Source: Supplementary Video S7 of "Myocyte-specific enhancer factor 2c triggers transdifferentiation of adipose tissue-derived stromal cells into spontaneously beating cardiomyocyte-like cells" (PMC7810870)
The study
The authors isolate the stromal vascular fraction (SVF), a mixed cell population, from the inguinal subcutaneous fat of adult C57BL/6J mice. They grow it as a primary culture on uncoated plastic in minimal growth medium, without added inducing factors, and study the behaviour and identity of the cells that appear, including whether any resemble heart muscle cells.

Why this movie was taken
It is part of the basic description of the culture, at day 14. It is a single phase-contrast view of living, unmodified cells, with no colour or fluorescent signal shown. The paper distinguishes round cells, elongated tube-like cells and spindle-shaped cells in such cultures. A companion movie shows calcium fluorescence (Fluo-8) corresponding to this one. Calcium movies were recorded at 15 frames per second; the rate of this phase-contrast movie is not stated. No clock or scale bar is printed in the frames.

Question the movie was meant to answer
Do any cells in the day-14 culture move, which shapes of cell do so, and with what pattern in time?

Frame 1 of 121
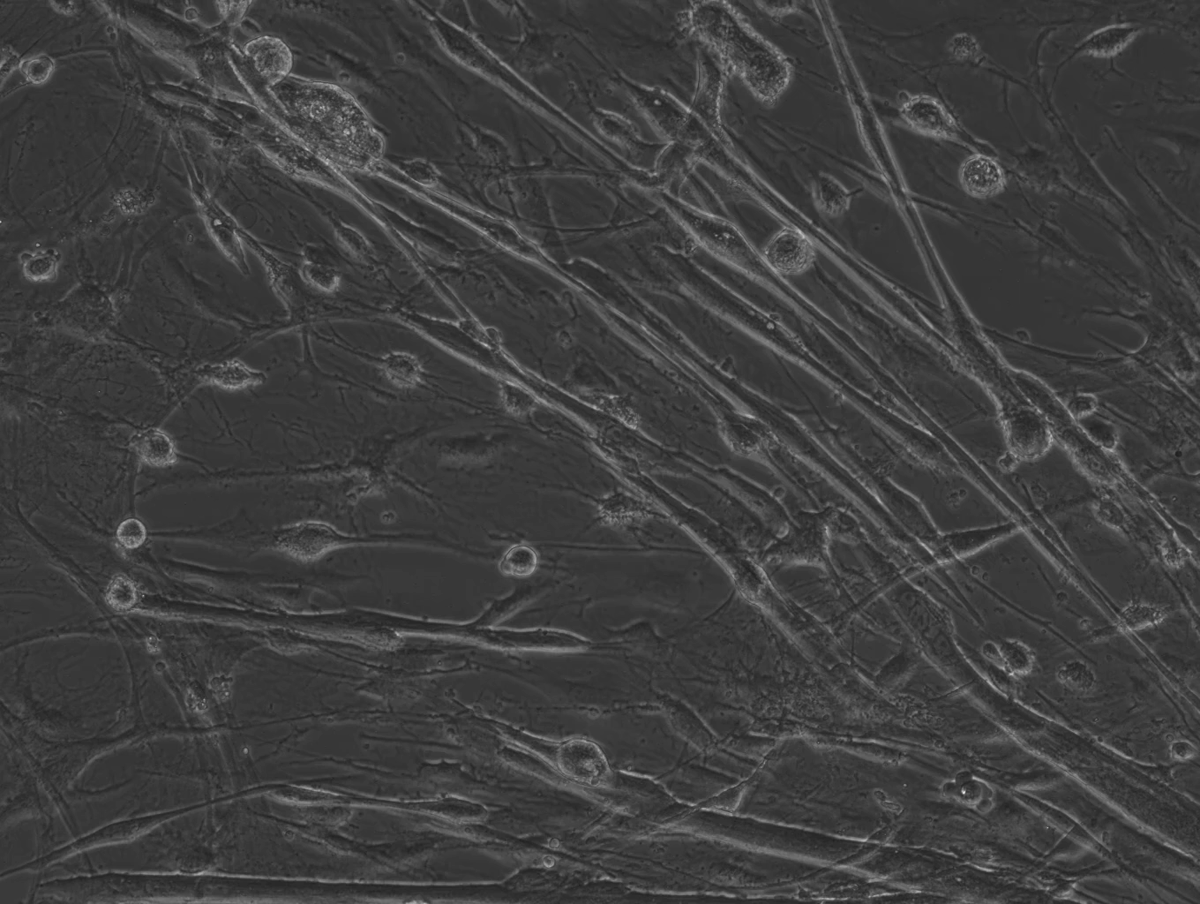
The stromal vascular fraction is what remains of fat once the adipocytes are removed: stromal progenitors, vessel-wall and endothelial cells, immune cells and possibly stray muscle precursors. After 14 days on plastic without inducing factors, this culture has sorted itself into distinct forms. Long tube-like cells run side by side in a diagonal bundle, with more along the lower edge. Slender spindle cells and thin, flat, probably fibroblast-like cells spread between and beneath them, while round, granular cells sit on or beside the tubes. Rounding could mean weak adhesion, an immune identity, division or dying, and shape alone cannot decide.

The long parallel tubes resemble myotubes, which in skeletal muscle form by fusion of precursors, but no striations or nuclei can be counted here, so a cardiac-like, skeletal or smooth-muscle identity stays open. In any muscle cell, a rise in cytosolic calcium lets myosin pull on actin; a cell anchored at its ends then shortens or tugs on its neighbours. Cardiac cells typically beat rhythmically, whereas cultured skeletal myotubes often twitch irregularly, though either can overlap.

The movie asks which cells move by themselves, and whether they do so together. This single frame gives only their starting positions: it cannot show whether a given cell is at rest or already contracting.

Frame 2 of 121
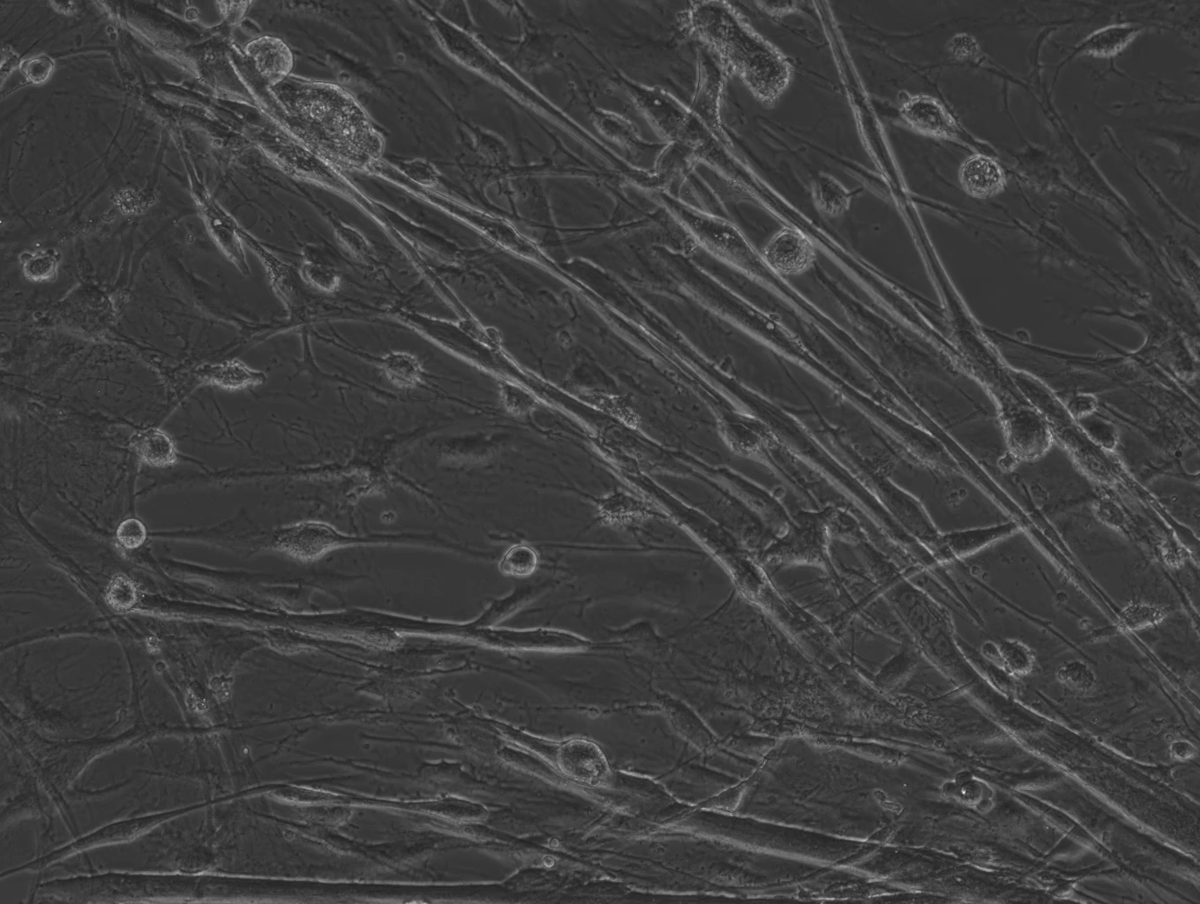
The tube that runs from the head of the diagonal bundle contracts in this single step. The round cell beside the head moves down the bundle while the granular cells riding on the tube move up towards it, so the two draw together by roughly half a percent of the distance between them. Because both ends move inward, this is shortening between them and not a drift of the whole field. The long tubes in the middle of the bundle are tugged the same way, towards the head.

So fast an onset suits a rise in calcium letting myosin pull on actin, although calcium is not reported in this movie. The force stays local: the tube along the bundle's outer flank hardly moves, and the tubes and round cell at the lower edge stay still. The round cell at the head could be a passenger, since it sits against the tube that pulls. One contraction does not show a rhythm, and the frame rate is not stated.

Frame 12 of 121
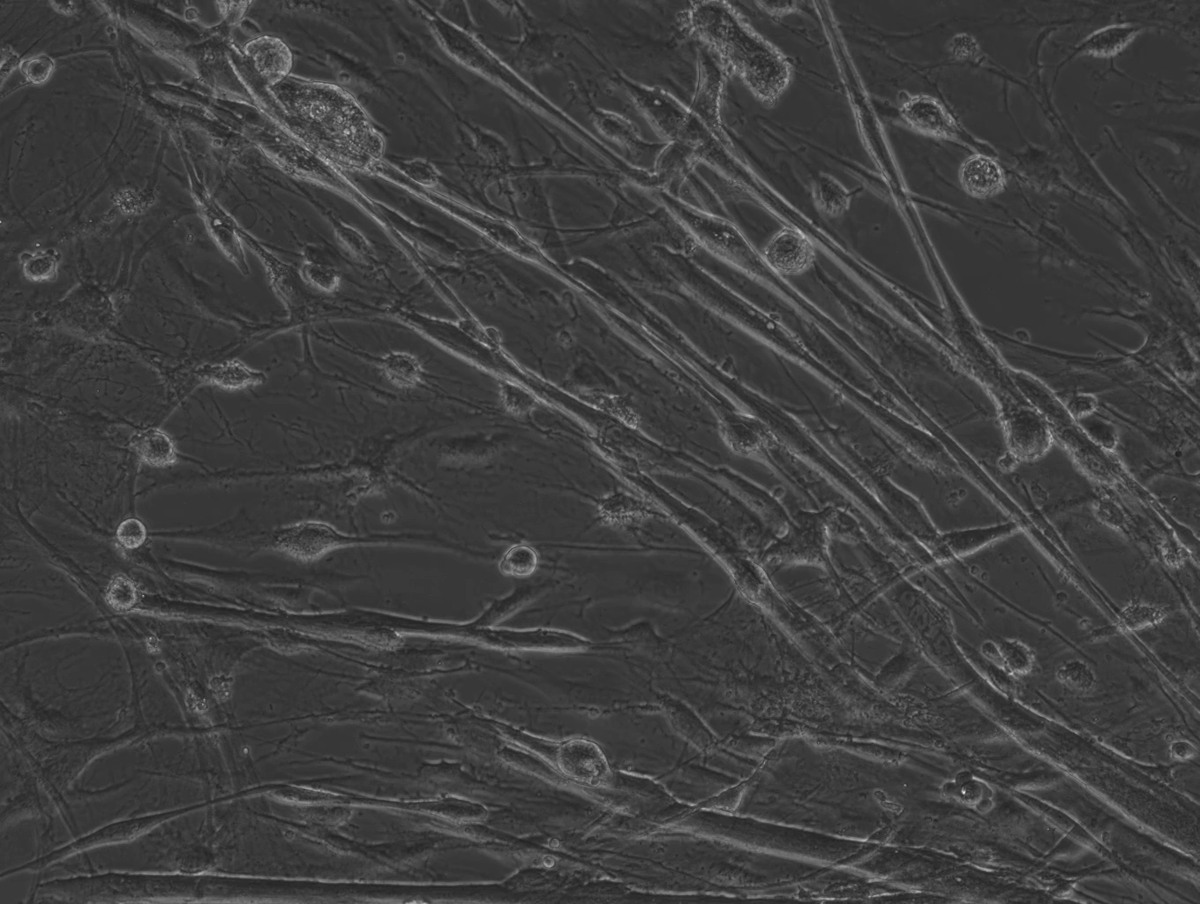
The head tube finishes its contraction and relaxes. It is shortest at frame 3, then lengthens gradually, reaching half-recovery by about frame 6 and its resting length by about frame 11. The round cell at the head and the granular cells on the tube slide apart again. Contraction in one or two frames followed by recovery over about eight is the fast-on, slow-off shape of a muscle twitch or beat, probably because calcium must be cleared before the cross-bridges let go.

A second tube behaves quite differently. Farther down the bundle, the long tube that passes the swollen cell body shortens slowly through the whole interval, drawing its lower end and the spindle cell attached there up the bundle while the middle of the bundle moves down. It is still shortening as its neighbour lengthens, so the two are not one mechanical unit. The tube along the outer flank also creeps in one direction, possibly still relaxing from a contraction before the recording began. The lower-edge tubes remain still.

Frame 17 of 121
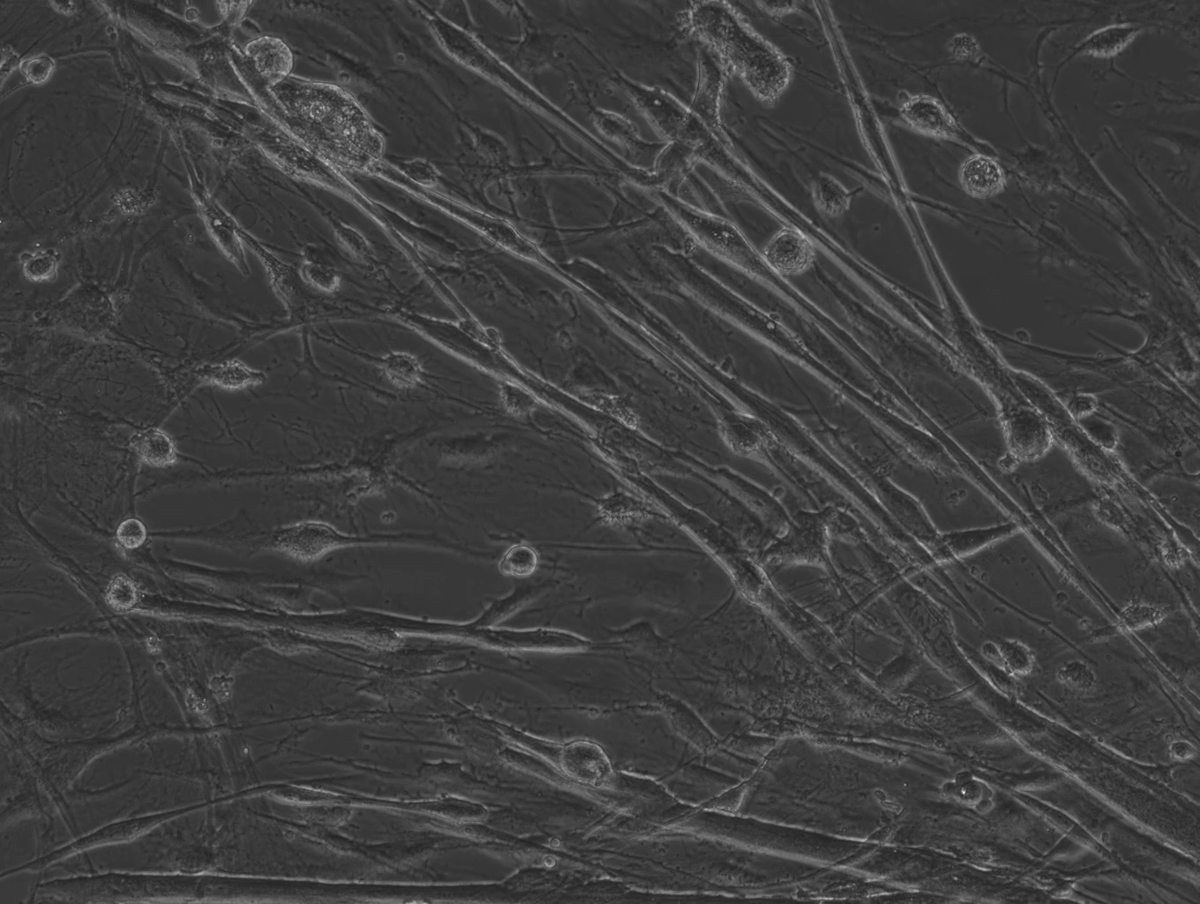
The culture contracts in several places almost together. The head tube begins its second beat between frames 15 and 16, fourteen frames after the first, again pulling the round cell at the head and the granular cells on the tube towards each other. In the same step the tube along the outer flank of the bundle starts to move, drawing its upper stretch down the bundle.

One step later, between frames 16 and 17, a thick tube at the lower edge contracts much more strongly. The round cell at one end of it is dragged along its axis, and the tube's far part moves the opposite way, so the tube shortens from both sides and the round cell probably rides as cargo. The thin strands, the granular texture of the flat cell and the wide tube that meets the lower end of the bundle are pulled as well.

The tubes therefore generate force on their own. Close timing could mean electrical coupling, a mechanical trigger or chance, and one coincidence cannot separate these. At an assumed 15 frames per second, the head tube's beats are about a second apart.

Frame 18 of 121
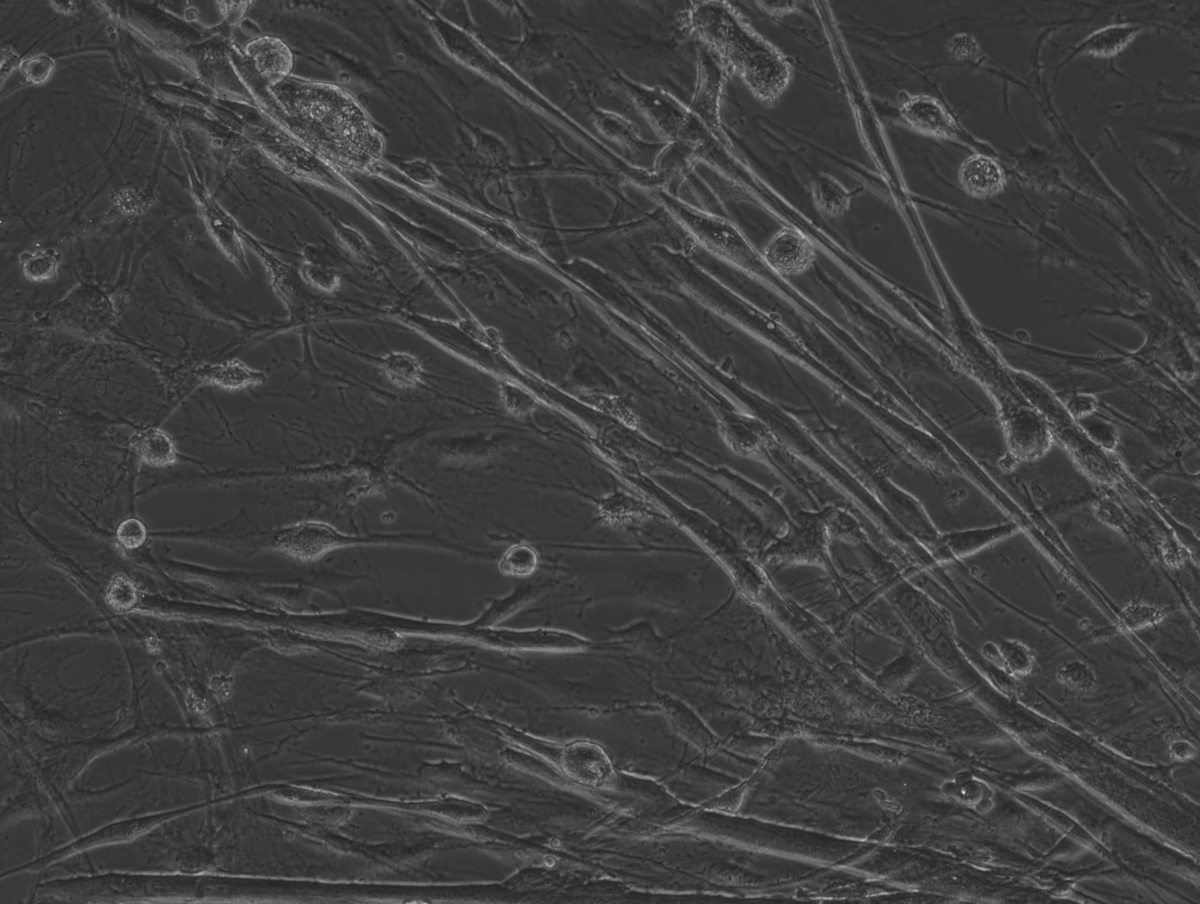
The lower-edge tube is still shortening, so this single step catches the later part of its contraction. The round cell on it moves farther along the axis and the far part of the tube continues to meet it. Strands joined to that tube follow, and the granules of the flat cell at the lower end of the bundle shift as well, so force reaches non-tubular neighbours through their attachments.

The tube along the outer flank of the bundle also goes on contracting and bends further. The head tube has already passed its peak and begins to lengthen. These three tubes thus started within about one or two frames of each other, but develop tension at different speeds: the head tube is fastest, the flank tube slowest. That would be odd for cells driven as one unit, and suggests separate cells with their own activation or load. The isolated round cells on the plastic, away from the tubes, stay in place.

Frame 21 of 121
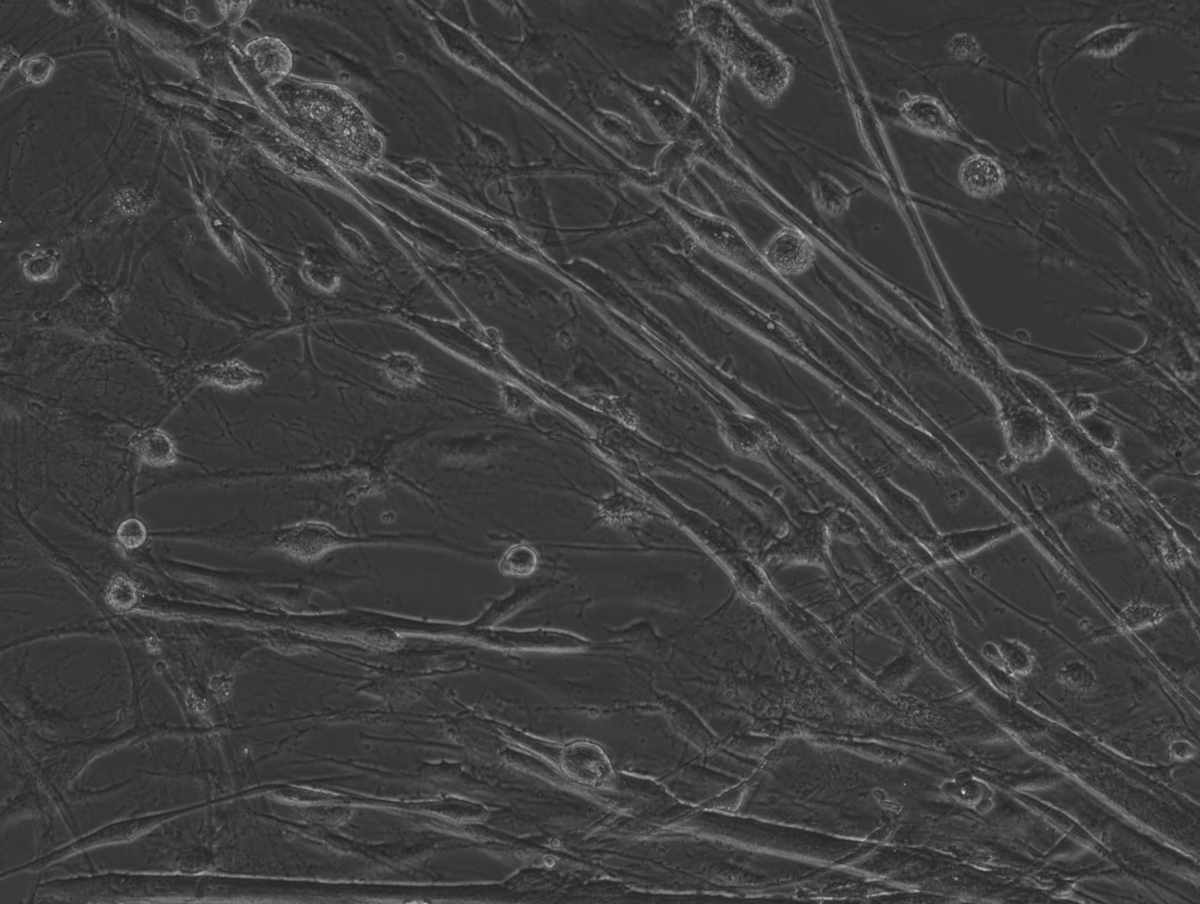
The contractions pass from shortening to relaxation. The lower-edge tube is shortest around frames 18 to 19, having drawn in by about 1.6 percent between its round cell and its far part, and by frame 21 roughly a fifth of that has been given back. The round cell on it has begun to return along the same path. The granules of the flat cell and the crossing strands recoil with it, so they stretched elastically and were not torn free.

The tube along the outer flank reaches its full contraction around frame 19 and holds it through frame 21, while the head tube has relaxed by well over a third. The swollen-body tube is now lengthening: its lower end, with the attached spindle cell, moves back down the bundle. Neighbouring tubes are therefore in different phases at the same moment. All this fits muscle-like cells that share a substrate and pull on one another without a common clock, but the movie alone does not give the muscle type.

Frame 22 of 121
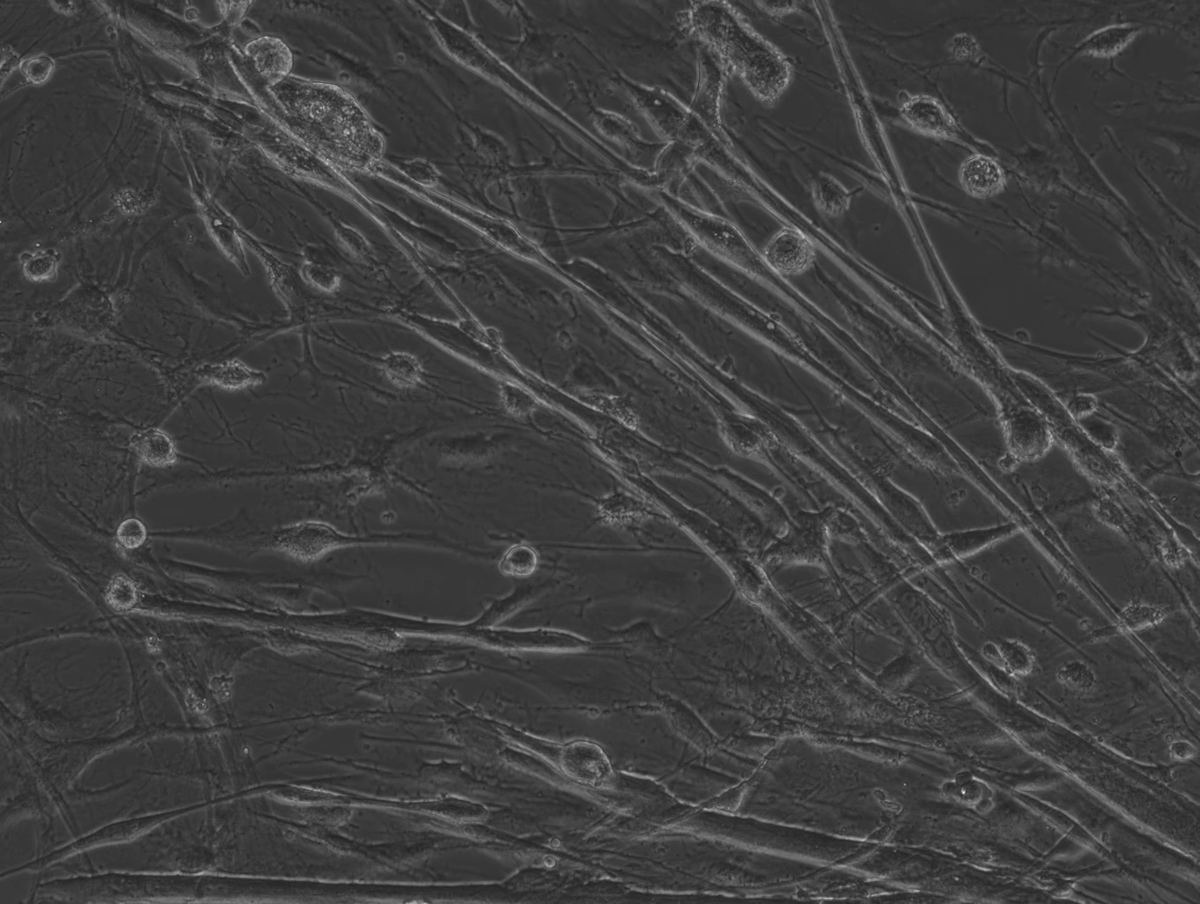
The culture goes on relaxing over this single step, and no fresh contraction begins. The lower-edge tube lengthens most, carrying its round cell back towards the starting position. The head tube lengthens a little, and the tube along the outer flank makes its first small step back from the hold of the last few frames.

None of these tubes springs straight back. In muscle generally, relaxation is slower than the rise of force because calcium must be pumped away and the remaining cross-bridges must detach, and the attached cells then return the tube to length by elastic recoil. The gradual return seen here suits that, though calcium is not reported. The isolated round cells off the tubes do not shift, so the movement belongs to the tubes and what they hold.

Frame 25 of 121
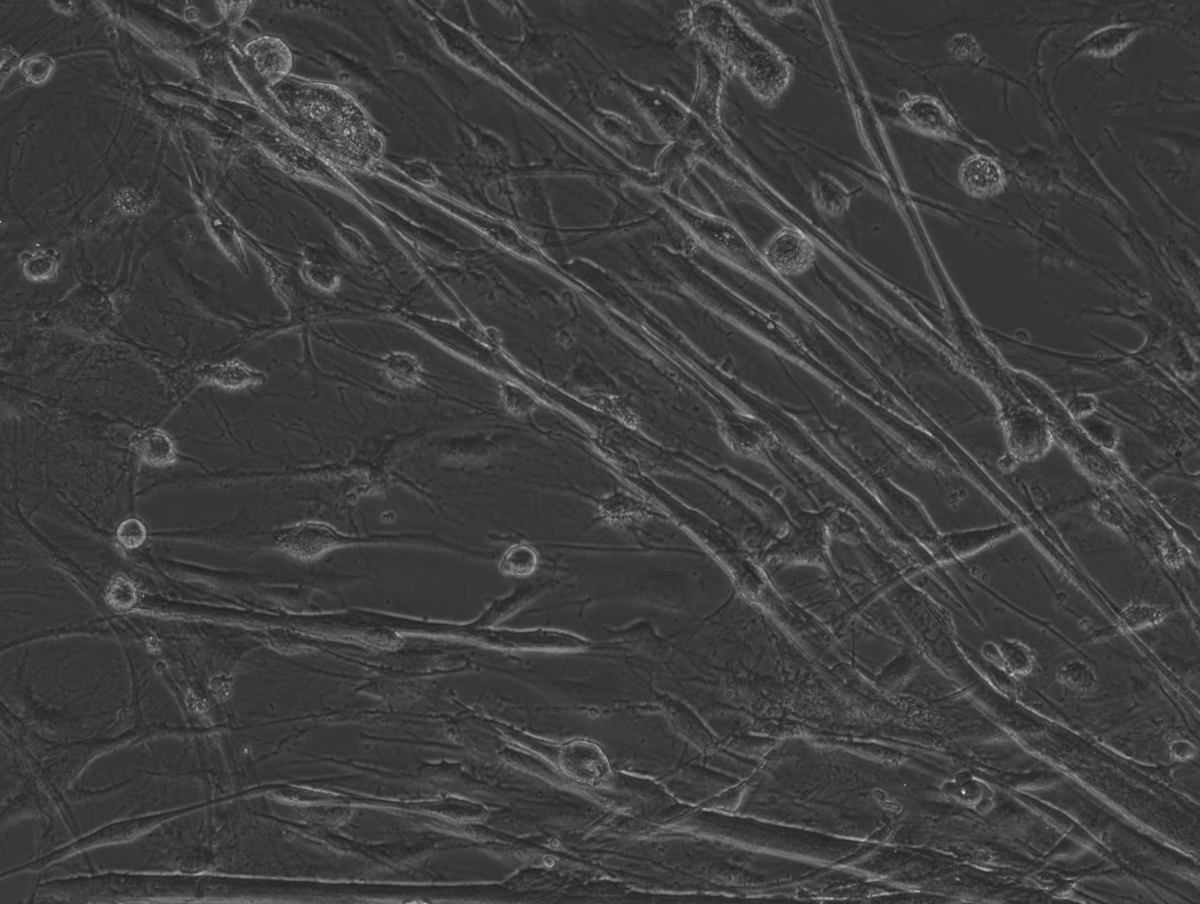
The tubes continue to relax, each at its own pace. The head tube is almost back to its resting length, and the lower-edge tube has recovered about 60 percent of its shortening, so the round cell on it has been carried most of the way back. The tube along the outer flank, which contracted more slowly, also relaxes more slowly. The spindle cell at the lower end of the swollen-body tube keeps moving down the bundle as that tube lengthens.

Not every cell is relaxing. A slender tube higher in the bundle, beside the large round cell, shifts down the bundle over these frames, against the timing of its neighbours. This could be its own contraction or a release of load, and one excursion cannot tell. The round cell's smooth return with its tube supports the reading that it is a passenger, but a contribution of its own cannot be excluded.

